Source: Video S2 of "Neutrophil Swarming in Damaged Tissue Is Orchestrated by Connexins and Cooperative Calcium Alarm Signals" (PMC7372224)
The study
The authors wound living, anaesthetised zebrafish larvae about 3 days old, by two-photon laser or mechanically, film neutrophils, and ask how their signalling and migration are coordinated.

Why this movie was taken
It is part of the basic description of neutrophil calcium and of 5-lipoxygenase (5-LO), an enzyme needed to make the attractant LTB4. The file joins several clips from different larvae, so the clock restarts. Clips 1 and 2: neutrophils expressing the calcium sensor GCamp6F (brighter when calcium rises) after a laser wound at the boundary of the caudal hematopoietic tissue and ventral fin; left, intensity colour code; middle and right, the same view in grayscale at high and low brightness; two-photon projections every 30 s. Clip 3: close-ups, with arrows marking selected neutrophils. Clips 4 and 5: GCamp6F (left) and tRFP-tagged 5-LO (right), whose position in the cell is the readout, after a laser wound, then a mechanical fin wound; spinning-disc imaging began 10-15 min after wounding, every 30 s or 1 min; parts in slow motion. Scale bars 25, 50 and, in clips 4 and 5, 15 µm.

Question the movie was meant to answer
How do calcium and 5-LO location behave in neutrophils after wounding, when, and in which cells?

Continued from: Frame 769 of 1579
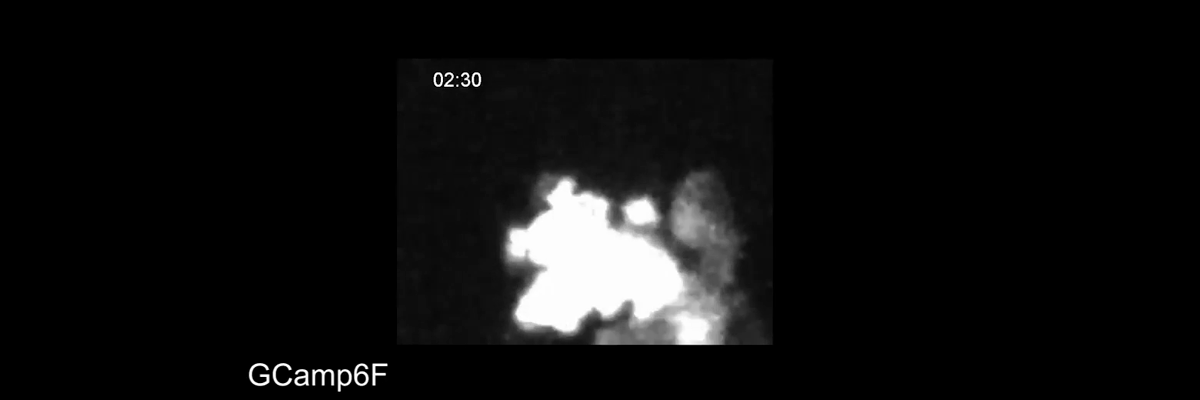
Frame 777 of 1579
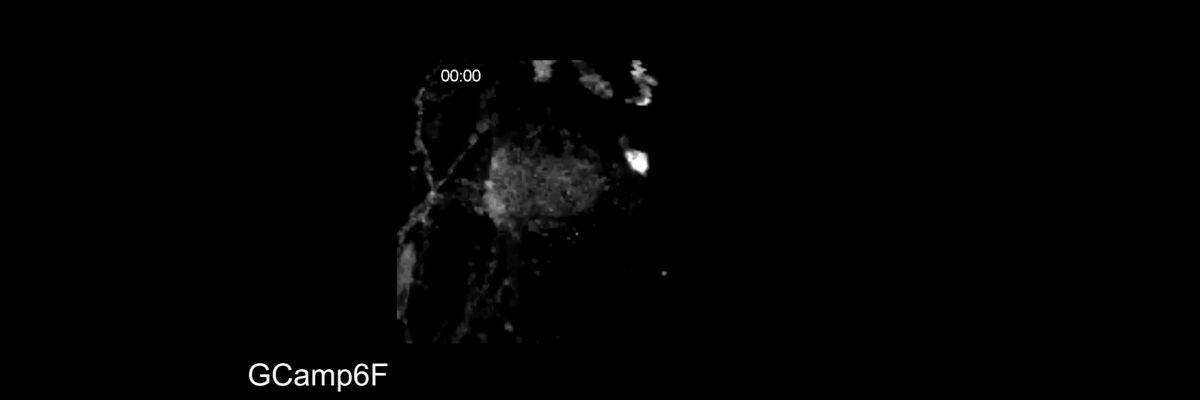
A new scene begins, earlier in the swarming process: no neutrophil cluster has formed, and high calcium is confined to one small, compact cell at the edge of what is probably the wound. The large, speckled oval resembles the laser-damaged areas in the first two larvae, so its weak signal is more likely autofluorescence or debris than neutrophil calcium. The fine branching lines on its other side are probably not neutrophils either.

Three neutrophils farther off have low to moderate GCamp6F signal, the nearest with a bright spot at one end, and none touches the saturated cell. That cell resembles the second larva's possible pioneer, where strong calcium preceded gathering; its compact shape would suit a damaged or dying cell, but its fate is not shown.

Nothing changes within 00:00, and the restarted clock leaves time since wounding unknown. If this cell seeds a swarm, distant neutrophils should converge on it while dim. The previous pair's calcium is not followed past 02:30.

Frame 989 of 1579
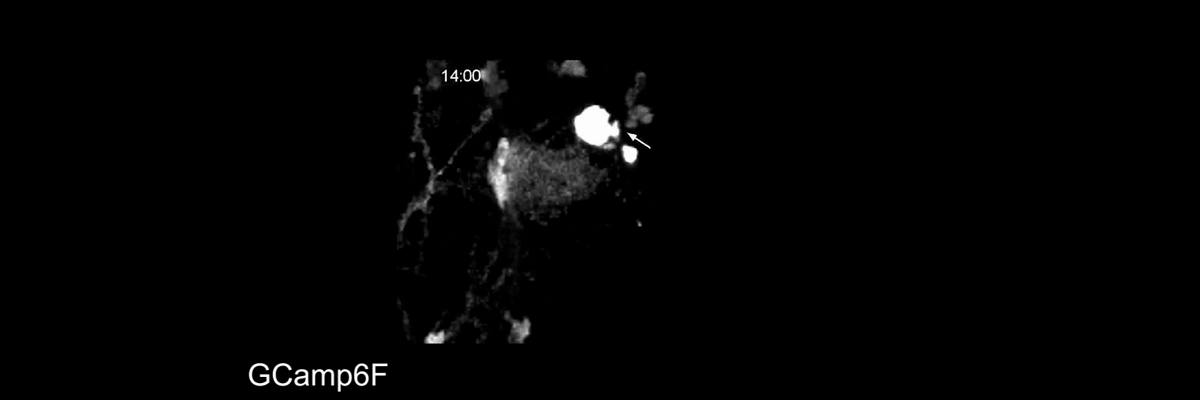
The pioneer's prediction largely holds: a dim neutrophil reaches the bright cell, and its calcium appears to rise from the contact. By 01:30 the bright body has begun to lengthen, so the cell has spread or another has joined it, and at 03:00 the marked neutrophil touches it with GCamp6F still low. At 03:30 only the base at the junction is bright; at 04:00 the cell is saturated to its far end, clear of the others. So the signal crosses the whole cell in about half a minute and the full response follows touch by about one minute. The group then rounds into a compact, saturated mass by 11:00, and at 14:00 new dim neutrophils lie close by, not yet sharing the signal. A small saturated body has drawn away near the pioneer's original spot, still tied to the mass by a thin bright strand at 13:00, perhaps the pioneer itself or a remnant.

Across the wound, what is probably a neutrophil arrives dim on the margin by 01:00, flattens against it and flares at 02:00, dimming between 11:30 and 14:00, without a cluster forming. Wound signals, or touching dead tissue, can therefore probably raise calcium without a bright neutrophil neighbour, and high calcium alone does not guarantee a swarm.

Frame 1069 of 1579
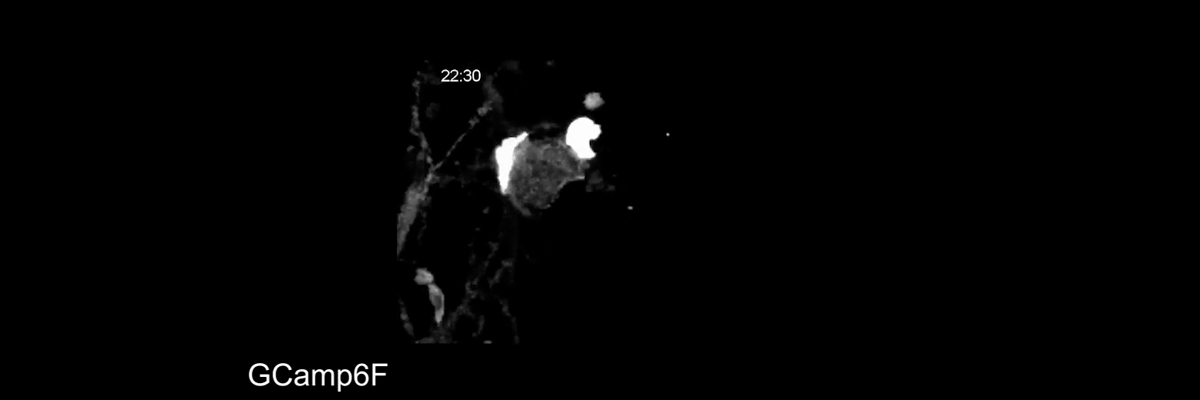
The cluster grows by adding newly activated neutrophils, then shrinks as calcium falls and at least one cell separates. At 15:30 a saturated bridge links it to the small bright body, and by 17:00 another bright arm fills the place of the dim neutrophils alongside, probably because they joined and raised calcium. By 18:30 a dim cell lies where the small body was, and it is gone by 19:30, so that body was more likely a living neutrophil that cleared calcium than a remnant.

The outer lobe also dims after 18:30 and by 22:30 lies detached, suggesting that a cell lowered its calcium before leaving. The remaining core stays saturated but compact.

Across the wound, calcium in the flattened margin cell pulses: it flares at 14:30, falls by 16:30, flares again at 18:00, and is strong once more from about 20:30 to the end, so its earlier dimming was only one trough. The body pressed against it brightens with the 14:30 flare too, yet no swarm forms: repeated calcium rises, even beside a neighbour, are not sufficient.

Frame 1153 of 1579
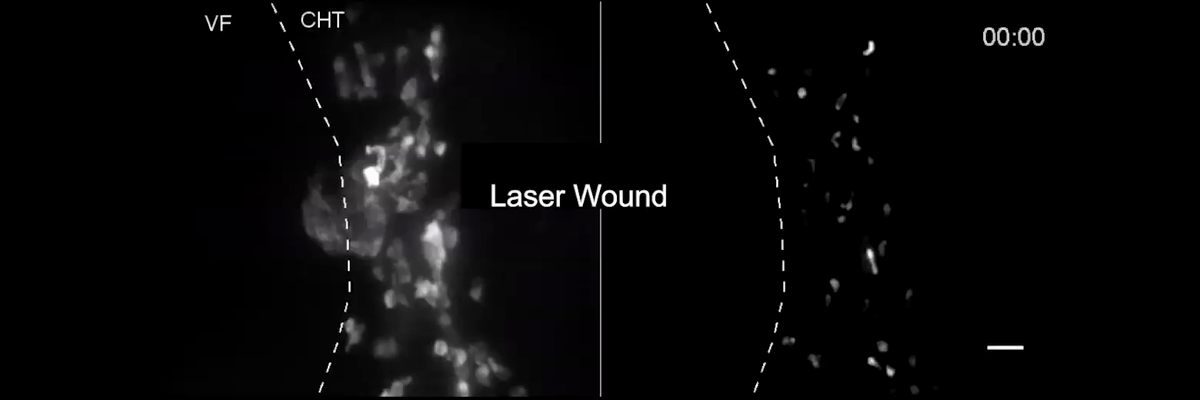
A fourth scene adds 5-LO to the calcium readout, and it starts with one pioneer-like neutrophil already at high calcium. This cell, at the upper hematopoietic-tissue margin of the laser-damaged area, has saturated GCamp6F, and a hooked, fairly bright cell or process touches it. Most other neutrophils are low to moderate and no dense cluster has formed. Imaging began 10-15 minutes after wounding, so the two-minute wound-wide rise seen in the second larva should be over, and this is more likely the later, local signal.

5-LO appears as compact, sometimes curved spots smaller than the GCamp6F-filled cells, which suggests that much of it lies in the nucleus, as in some resting leukocytes. The brightest spots are in cells far from the high-calcium one, where only faint 5-LO is visible, so spot brightness probably reflects expression. Activation should appear instead as redistribution to a rim at the nuclear envelope, which this scale does not resolve.

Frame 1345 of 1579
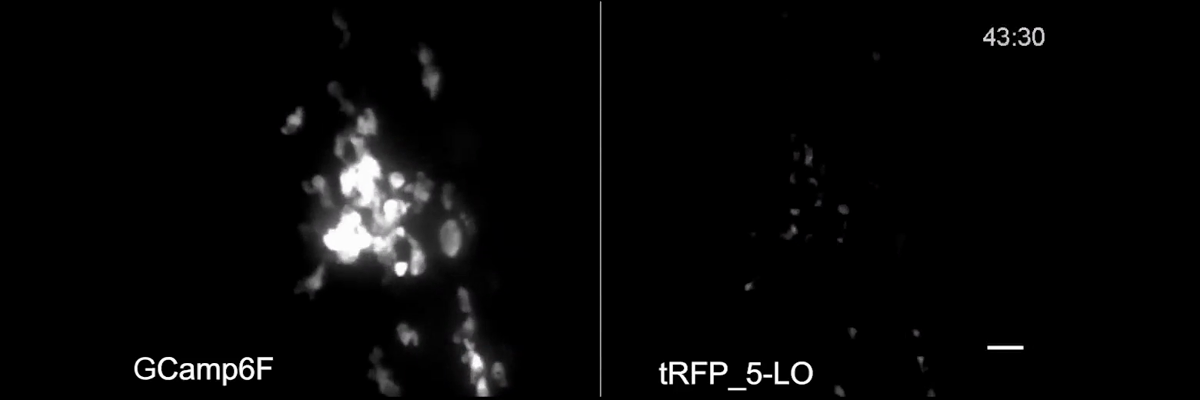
The neutrophils swarm around the pioneer-like cell, and in one cell at the cluster edge 5-LO redistributes after its calcium has risen. By 09:00 a dense, saturated GCamp6F mass covers much of the wound, while elongated cells outside, probably arriving, stay dimmer, repeating the earlier link between high calcium and clustering.

In the boxed cell's area, GCamp6F climbs to near saturation between 22:30 and 24:00, and the 5-LO body there becomes larger and paler. At 26:30 the enlarged view shows 5-LO spread evenly through an oval body, consistent with a nucleus. At 27:00 it is mottled, and from 27:30 a brighter rim surrounds a centre about half as bright, most clearly at 28:00, as expected if the enzyme moves to the nuclear envelope, where LTB4 synthesis starts. GCamp6F is already falling by then and is low around the body by 29:30, while the rim persists to 30:30. So calcium rose a few minutes before the rim formed, and the rim outlasted it. This order fits calcium-driven relocation but does not prove it: a swelling, rounding nucleus and vanishing sensor also suit a dying, leaky neutrophil.

Most other 5-LO remains in compact spots, so relocation is not evident across the cluster. By 43:30 the mass has loosened into two bright foci; 5-LO dims outside the cluster too, suggesting bleaching.

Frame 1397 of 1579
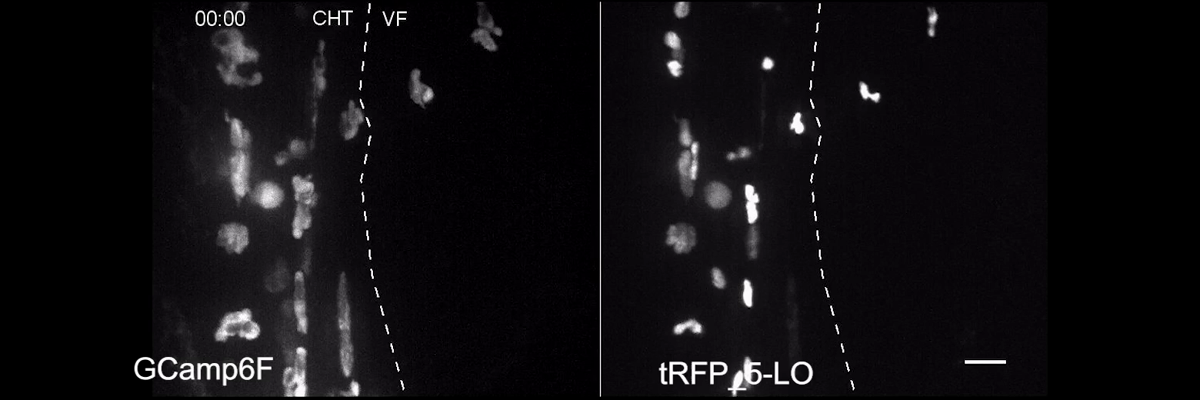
The laser-wound cluster keeps its high calcium to the end of the clip at 60:00. Its two foci rejoin by 48:00 into an arc around a dimmer centre, so the loosening I noted was not dispersal, although the upper part weakens by the end. Neutrophils are still approaching dim: at 52:30 a long, thin process links one to a bright body at the cluster base, either its own front with raised calcium or a second cell. No new 5-LO rim is resolved.

A new scene after mechanical fin wounding opens at 00:00 with no cluster and no strongly elevated cell. Most neutrophils remain in the hematopoietic tissue (CHT), many stretched lengthwise, perhaps along vessels; a few lie in or near the ventral fin (VF), possibly early recruits. In several, 5-LO fills compact, lobed bodies smaller than the GCamp6F outline, supporting its nuclear location at low calcium. Rounded cells show weaker 5-LO across the whole body, so they may be less mature or another cell type. This gives a baseline for relocation.

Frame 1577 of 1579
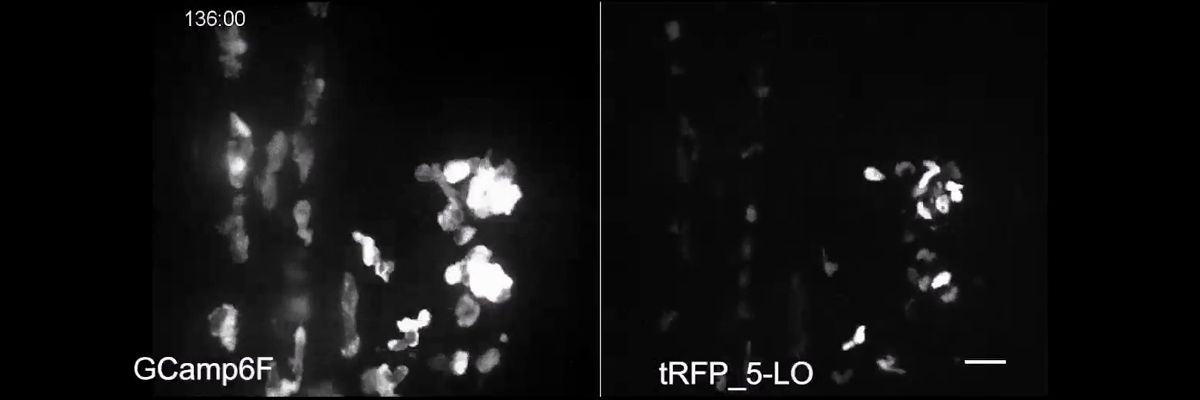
The neutrophils swarm at the mechanical wound, and in one of them 5-LO shifts to a rim during a burst of calcium. Within 4 to 16 minutes recruits crawl through the fin and gather in a loose line, probably near the wound margin, several with strong GCamp6F signal; some dim by 46:00. The lower group stays small, and the upper holds only one or two cells at 76:00. New recruits join it from 94:00, and at 102:00 it is a saturated mass.

At that moment the enlarged cell, within the mass, has 5-LO filling a solid, lobed body with a thin tail, probably its nucleus. One minute later the same body has swollen into two rounded, hollow ones joined by a bridge, the larger with a rim clearly brighter than its centre: the redistribution expected at the nuclear envelope. At 104:00 they are separate and still rimmed, while GCamp6F around them has dropped and the diffuse signal that spread beyond the cluster at 103:00 has faded. So the shift follows or accompanies a calcium burst within about a minute. Rounding lobes and lost sensor may also mean the cell is dying; other work finds early swarming neutrophils releasing chromatin (PMC8298094).

Both fin groups grow by 136:00, when one clustered cell has a ring-like 5-LO body, possibly just a ring-shaped nucleus, and most keep compact or curved ones, so relocation is selective. Some recruits are bright while apart, so cluster contact is not required. Cells in the hematopoietic tissue stay much dimmer; their fading 5-LO suggests bleaching.

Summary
Neutrophils detect damage, crawl to it and gather, while calcium rises can activate 5-LO and so LTB4 synthesis, as known from other work. In both larvae filmed from before the laser wound, calcium first pulsed in resident neutrophils: low at 01:06, high along the whole tissue by 01:28 and nearly gone by 05:30 in the first; low at 00:36, high around the wound by 01:13 and mostly cleared by 03:03 in the second. Calcium then rose locally. In the first, wound-edge cells flared from 06:36 and a saturated cluster stood by 22:00; in the second, one wound-edge cell flared at 17:44, neighbours gathered by 25:05, and separate flares ran from 26:55 to the end. Close-ups show dim newcomers reaching full brightness about 0.5-2.5 minutes after touching bright cells, and some cells later dimming. ATP passed at short range is a plausible but unshown link. In the mechanically wounded larva, fin recruits had high calcium by 16:00 and two large clusters by 136:00. 5-LO mostly stayed in compact, probably nuclear bodies, but in one clustered cell per clip it changed from an even filling to a bright rim.

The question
The movie answers the calcium part clearly and the 5-LO part for single cells. Calcium rises twice: briefly in neutrophils around a laser wound (frames 65-77, 285-337), then strongly and repeatedly in wound-edge and clustering cells (frames 233, 405, 441-1069), while most migrating or distant cells stay dim. Rises after touch (frames 501, 569, 629, 705, 769, 989) support transmission at contacts without proving it; a flaring cell on the wound margin (frame 989) and bright separate recruits (frame 1577) show that a bright neighbour is not always required. 5-LO shifts to a rim in a cluster-edge cell between 26:30 and 28:00, a few minutes after its area reached high calcium (frame 1345), and in a fin-cluster cell between 102:00 and 103:00, with a calcium burst (frame 1577). That calcium caused the shift, and that LTB4 was released, is not shown.

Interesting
1. Several newcomers' calcium starts at the contact side (frames 569, 705, 989, and the marked cell at 769), while some touching neighbours stay dim (frame 629) and one brightens at its outer end too (frame 769). Contact may need channels or receptors that only some cells have ready. Moderately sure; glare and overlap interfere. Test: fast imaging of sparsely labelled cells with an ATP sensor, blocking connexin channels or ATP receptors.

2. A cell flattened on the wound margin flares repeatedly (frames 989-1069) without seeding a swarm. Pioneers may therefore need something besides calcium, such as LTB4 or chromatin release; elsewhere, pioneers excluded a death dye before swarming and later released chromatin (PMC8298094). Low to moderate confidence; the cell's identity is uncertain. Test: film calcium with a death marker, and raise calcium in single neutrophils optogenetically, with and without 5-LO.

3. In both cells with a 5-LO rim, the body swells or rounds and GCamp6F falls within minutes (frames 1345, 1577). Either 5-LO stays on the envelope after calcium clears, or relocation marks neutrophils that are about to die, whose last LTB4 could call in others. Unsure, with two cells. Test: add nuclear-envelope, calcium-independent cytosolic and membrane-integrity markers.

